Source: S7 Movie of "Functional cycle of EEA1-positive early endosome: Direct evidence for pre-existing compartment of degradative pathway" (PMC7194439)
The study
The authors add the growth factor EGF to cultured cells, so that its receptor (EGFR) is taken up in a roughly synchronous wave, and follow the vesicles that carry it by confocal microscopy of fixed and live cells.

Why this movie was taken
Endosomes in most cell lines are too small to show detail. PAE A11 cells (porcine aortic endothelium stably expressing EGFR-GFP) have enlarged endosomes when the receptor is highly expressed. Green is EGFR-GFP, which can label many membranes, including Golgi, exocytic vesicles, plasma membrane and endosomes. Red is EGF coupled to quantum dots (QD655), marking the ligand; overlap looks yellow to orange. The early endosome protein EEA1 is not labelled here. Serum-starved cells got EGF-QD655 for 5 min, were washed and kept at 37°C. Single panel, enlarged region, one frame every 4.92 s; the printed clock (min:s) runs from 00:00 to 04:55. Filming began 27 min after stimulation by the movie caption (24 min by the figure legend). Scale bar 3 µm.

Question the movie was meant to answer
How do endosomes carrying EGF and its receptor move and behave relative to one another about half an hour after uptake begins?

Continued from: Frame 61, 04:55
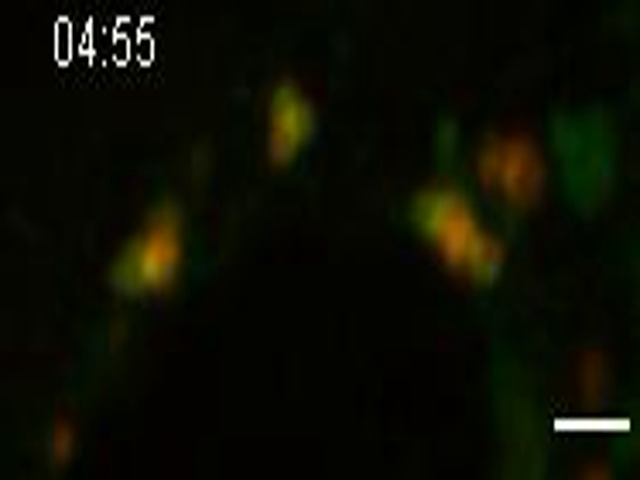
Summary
EGF-bound EGFR enters in small vesicles that feed early endosomes, where receptor is recycled or sorted for degradation. About half an hour after the pulse, round endosomes up to about 2 µm across carry EGFR around their rims and EGF-QD655 inside, and they sit in small groups. The leftmost row, about 4.5 µm long, folds by 00:39 into a compact cluster, with separate rims clear by 01:18. In the central trio, one endosome detaches at 00:59, appears to re-engage its partners through an EGFR-rich link around 02:07-02:22, and loses it by 02:37. The remaining pair pivots and travels as a unit, reversing direction between 03:31 and 04:05. It docks on the ligand-dominated cluster from 04:10, rolls around it and comes off by 04:50; its receptor-rich member is not recognisable at 04:55. Not every contact is brief: a small companion starting about 4 µm from that cluster reaches it at 01:33 and remains attached to the end. Flexible tethers and opposing motors probably explain this behaviour, but neither is labelled. Receptor and ligand distributions shift within seconds, mostly through rotation or focus.

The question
The movie answers this partly. Single endosomes and the pair move in short, reversible excursions of about 1-2 µm, while the two larger clusters mostly turn in place; the groups share no common drift. Endosomes approach repeatedly, and often touch, pivot and separate. Separation is clear at 00:59 and 04:50. Flexible contact shows in the pair from 01:13 to 03:31 and in the leftmost cluster's V at 01:53. Separate rims and unequal cargo (01:18, 02:37, 03:31) argue against rapid full fusion, and no complete merger is demonstrable. In a companion recording of the same cells, two endosomes went from contact to one round compartment in about a minute, whereas the pair here stayed joined for several minutes with its cargo unmixed. The rims of the leftmost cluster, and the ring of the ligand-dominated one, are no longer clear at 04:55, so fusion there cannot be excluded. With EEA1 unlabelled, tethering is inferred; one focal plane every 4.92 s could miss brief fusion, narrow bridges or overlap in depth.

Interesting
1. EGFR-positive links or streaks with little visible ligand appear at 02:07-02:27, 03:36-03:46 and 04:15. They could be recycling tubules carrying receptor without EGF, or tubules too narrow for quantum dots. In the companion recording a similar tubule joins two endosomes just before they touch and fuse, so the 02:07-02:27 link may be an encounter that stopped short of fusion. Confidence is low to moderate. Fast volumetric imaging with a SNX or Rab4/Rab11 marker, using EGF on a small dye, would test this.

2. The freed endosome shows a ligand-rich side through repeated turns (02:37, 03:31, 04:55), though weakly around 04:35-04:50. This may be a lasting cargo domain or a second, attached endosome. Confidence is moderate that the asymmetry is real and low for its cause. Correlative electron microscopy or super-resolution imaging with HRS labelled would separate these.

3. The main groups stay along the edge of a dark central area throughout, probably the nucleus, so motors or local crowding may confine them and promote repeated encounters. Confidence is moderate for the arrangement and low for the mechanism. Labelling nuclei and microtubules, then inhibiting dynein or depolymerising microtubules, would test it.

